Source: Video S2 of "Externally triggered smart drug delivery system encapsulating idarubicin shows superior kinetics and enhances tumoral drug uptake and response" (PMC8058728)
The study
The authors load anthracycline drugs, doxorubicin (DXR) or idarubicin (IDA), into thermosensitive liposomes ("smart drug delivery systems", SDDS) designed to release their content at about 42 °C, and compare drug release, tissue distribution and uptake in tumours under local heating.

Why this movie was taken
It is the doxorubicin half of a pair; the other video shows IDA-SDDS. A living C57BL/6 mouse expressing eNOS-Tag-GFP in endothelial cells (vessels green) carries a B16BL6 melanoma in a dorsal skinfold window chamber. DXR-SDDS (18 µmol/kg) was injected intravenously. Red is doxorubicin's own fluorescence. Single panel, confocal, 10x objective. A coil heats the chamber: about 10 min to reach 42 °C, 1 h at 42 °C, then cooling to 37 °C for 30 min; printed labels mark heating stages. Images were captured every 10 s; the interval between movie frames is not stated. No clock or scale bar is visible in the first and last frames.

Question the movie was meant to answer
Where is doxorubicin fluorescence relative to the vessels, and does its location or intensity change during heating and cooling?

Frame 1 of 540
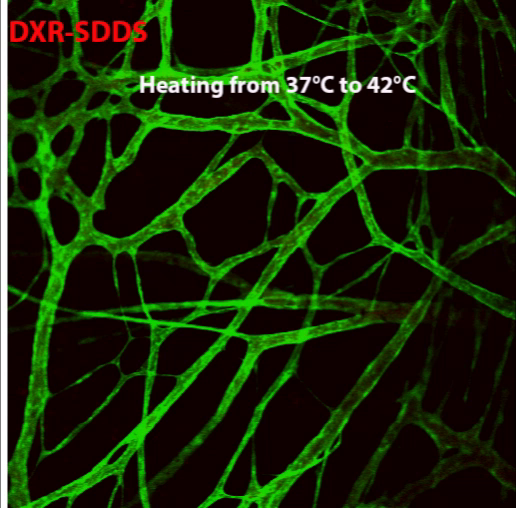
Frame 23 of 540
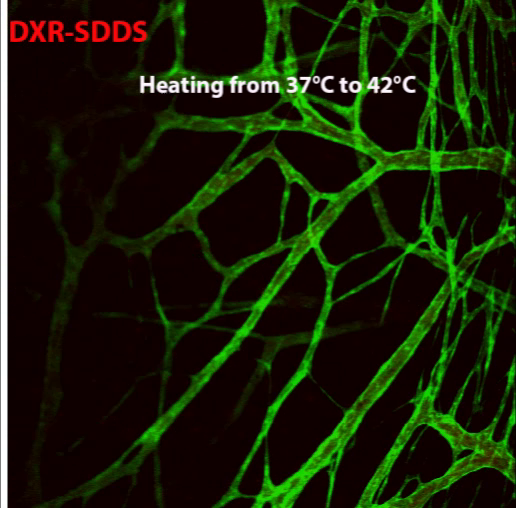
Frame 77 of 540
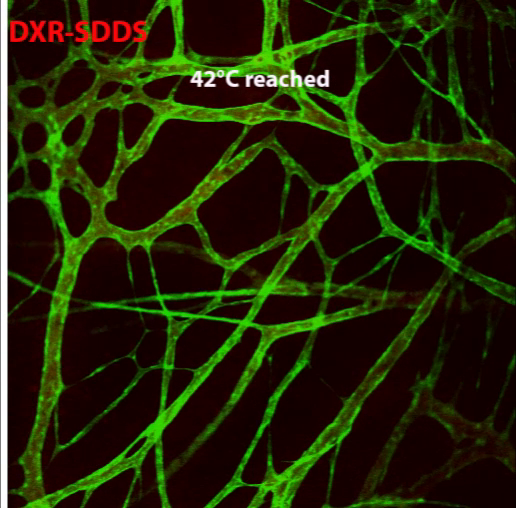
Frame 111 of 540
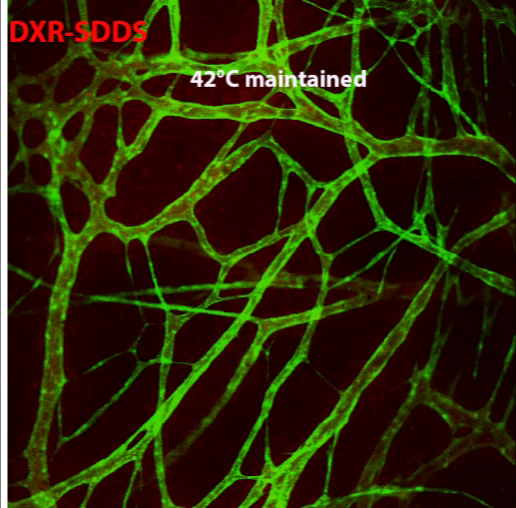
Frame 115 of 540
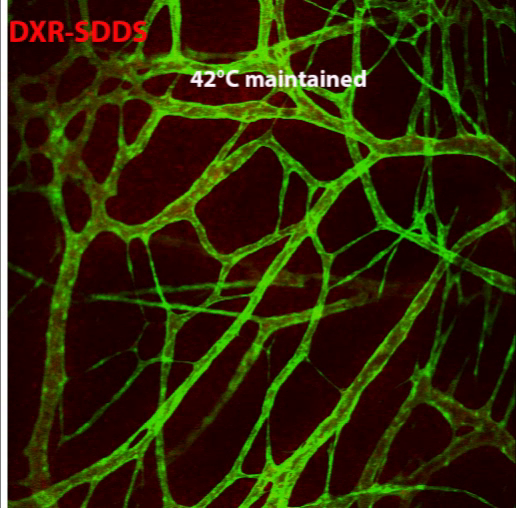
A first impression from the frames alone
A tapering capillary or sprout becomes a GFP-bright swelling on a thin thread. Seen: in early frames this process is a fairly even, tapering strand. From about frame 123 it shows a bright bulb with a thin thread beyond it. By about frame 291 and afterwards it is a spindle-shaped body on a very fine or interrupted stalk. The neighbouring capillary from the same vessel remains a continuous strand, so whole-field defocus is a weak explanation. Known: regressing or non-perfused capillaries can thin to strands while endothelial cell bodies remain as swellings. Inference: this could be local pruning or sprout retraction, possibly under heat or drug stress, though it starts early and may have been under way already. It differs from the fragment left of the trunk mentioned in my summary.

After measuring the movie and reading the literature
One thin vessel strand gathers into a bead
In one heated mouse tumour window, the fluorescent material along one of six very thin vessel strands drew together into a short bead on a faint thread, and one nearby side process collapsed into a ball and broke up; whether heat or drug caused this was not tested.

What cannot be tested comes first. There is no z-stack, plasma dye, basement-membrane label, or heat-only or untreated movie, and the one companion movie loses too much green to measure. Cause, lumen state and true pruning are therefore open.

What is seen is one event on 1 of 6 thin strands compared in one mouse. The strand hangs from an arching vessel and runs to a small Y-shaped node, so it is a bridge and not a free sprout. At first it carries a long bright body with a tapering tail. Between about frames 90 and 200 the body draws together from 20 to 9 px, with a fitted midpoint at frame 114. Both ends move inward, the stalk loses about two thirds of its signal, and the total changes little until about frame 340. Over the same frames the bridge and its neighbour each shorten by only about 2.5%, and the neighbour does not bead.

Several results cut against a strong claim. The sharpest part of the drop spans a focus step at frames 111-115, and body length correlates with the focus measure at baseline and late. A second bead, on another strand, existed in frame 1 and kept its form until about frame 440; it also brightened late, so brightening is not specific. The tracked body partly re-lengthened after frame 450 and no break was shown.

Focus is still unlikely to be the whole story. Shortening began before the step and went on after it while the neighbour's sharpness was steady, and dim frames did not change the shape.

One further process changed more plainly. A Y-shaped green process kept a long tail to frame 174, was a round body by about frame 190, and was in pieces by frames 240-260, while the vessel beside it stayed equally bright. It was out of focus in the first 45 frames, so it lacks an early baseline. If movie frames equal the 10 s captures, the collapse took under three minutes.

The best reading is local retraction of endothelial material, perhaps with Golgi gathering, since this tag marks Golgi and membrane. Zebrafish pruning that leaves one bridging cell on a thin extension is the nearest known case. Tip cells regress in untreated tumours of this same mouse line. Two events both falling after frame 76 would happen by chance with probability 0.74, so timing does not implicate heat.

The paper's text, Fig. 4 and supplement text do not report it. Its Fig. 5F histology already marks vessel damage after treatment. Blind scoring of thin strands in heat-only, drug-only and untreated windows, with z-stacks, would decide the cause.

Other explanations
1. Focus or z drift (0.2 as main cause). For: step at frames 111-115 with 16 to 13 px; length-focus correlations; bead 2's thread fades at frames 121-160, its far end recovering later. Against: shortening starts before the step and continues to about frame 200 while neighbour sharpness stays 0.30-0.31; dim frames 148-154 and 26-34 leave length at 12 and 18 px; the bead widens while the neighbour does not. A local tilt of this strand alone cannot be tested without a z-stack.

2. Passive tissue shortening (0.05). For: about 11% loss in both strands by the end. Against: only about 2.5% over the main change.

3. Golgi-GFP gathering inside an unchanged cell (0.25, overlaps the main reading). For: this tag marks Golgi and membrane. Against: stalk also dims. Not separable at 10x.

4. Spontaneous remodelling, unrelated to treatment (about 0.6 as the cause). For: bead 2 was a 14 px spindle in frame 1 and stayed 12-15 px to about frame 440, so beads on threads existed before 42 C; tip cells regress in untreated tumours of this line; if events fall at random in the movie, both landing after frame 76 has probability 0.74, so timing gives no evidence for heat. Against: nothing decisive.

5. Loss of flow: red in the bead cannot be separated from GFP bleed-through and tissue signal, so perfusion is unread.

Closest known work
Nearest: PMC4401649 (opened), zebrafish pruning: one bridging endothelial cell remains, one contact shrinks to a single cytoplasmic extension, the cell body joins the other branch; some steps take up to 12 h. Same: one body and a thin thread on a bridge. Different: embryo; here the body does not join a branch and no disconnection is seen. Left as new: one such compaction filmed in a heated, drug-treated mouse tumour window.
- PMC6018425 (opened): same mouse line, tumour window, untreated; tip cells regress into the stalk; GFP in membrane and Golgi. No bridge compaction or heat in passages read.
- PMC6045577 (opened): mouse cornea pruning by lumen condensation and retraction, imaged on consecutive days.
- PMC3795766 (opened): zebrafish eye vessel becomes partly unicellular and detaches over hours, with cell death.
- PMC8534089 (opened): same laboratory's heated window; warns of tissue expansion and altered vessel performance.
- PMC4628091, PMC4744262 (opened): doxorubicin thermosensitive liposomes in this model; no strand retraction in passages read.

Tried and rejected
- Defocus as sole cause: dim or blurred frames 26-34 and 148-154 did not switch the shape; a partial contribution at frames 111-115 remains.
- Uniform shortening: junction distances too small a change.
- General effect on thin strands: bead 2 unchanged to about frame 440; other strands unchanged by eye.
- Link to 42 C from timing: not supported, chance 0.74.
- Peak brightening as evidence: weakened, since bead 2 also brightens late.
- Perfusion from red: not readable.
- Repeat in the IDA movie: not measurable.
- The spread fit failed on bad values; the half-maximum fit was kept. Automatic tail lengths for the Y-shaped process were noisy; the image series was used.
- My earlier draft placed that process 65 px from the junction and dated vessel damage in the paper to 24 h only; both corrected.

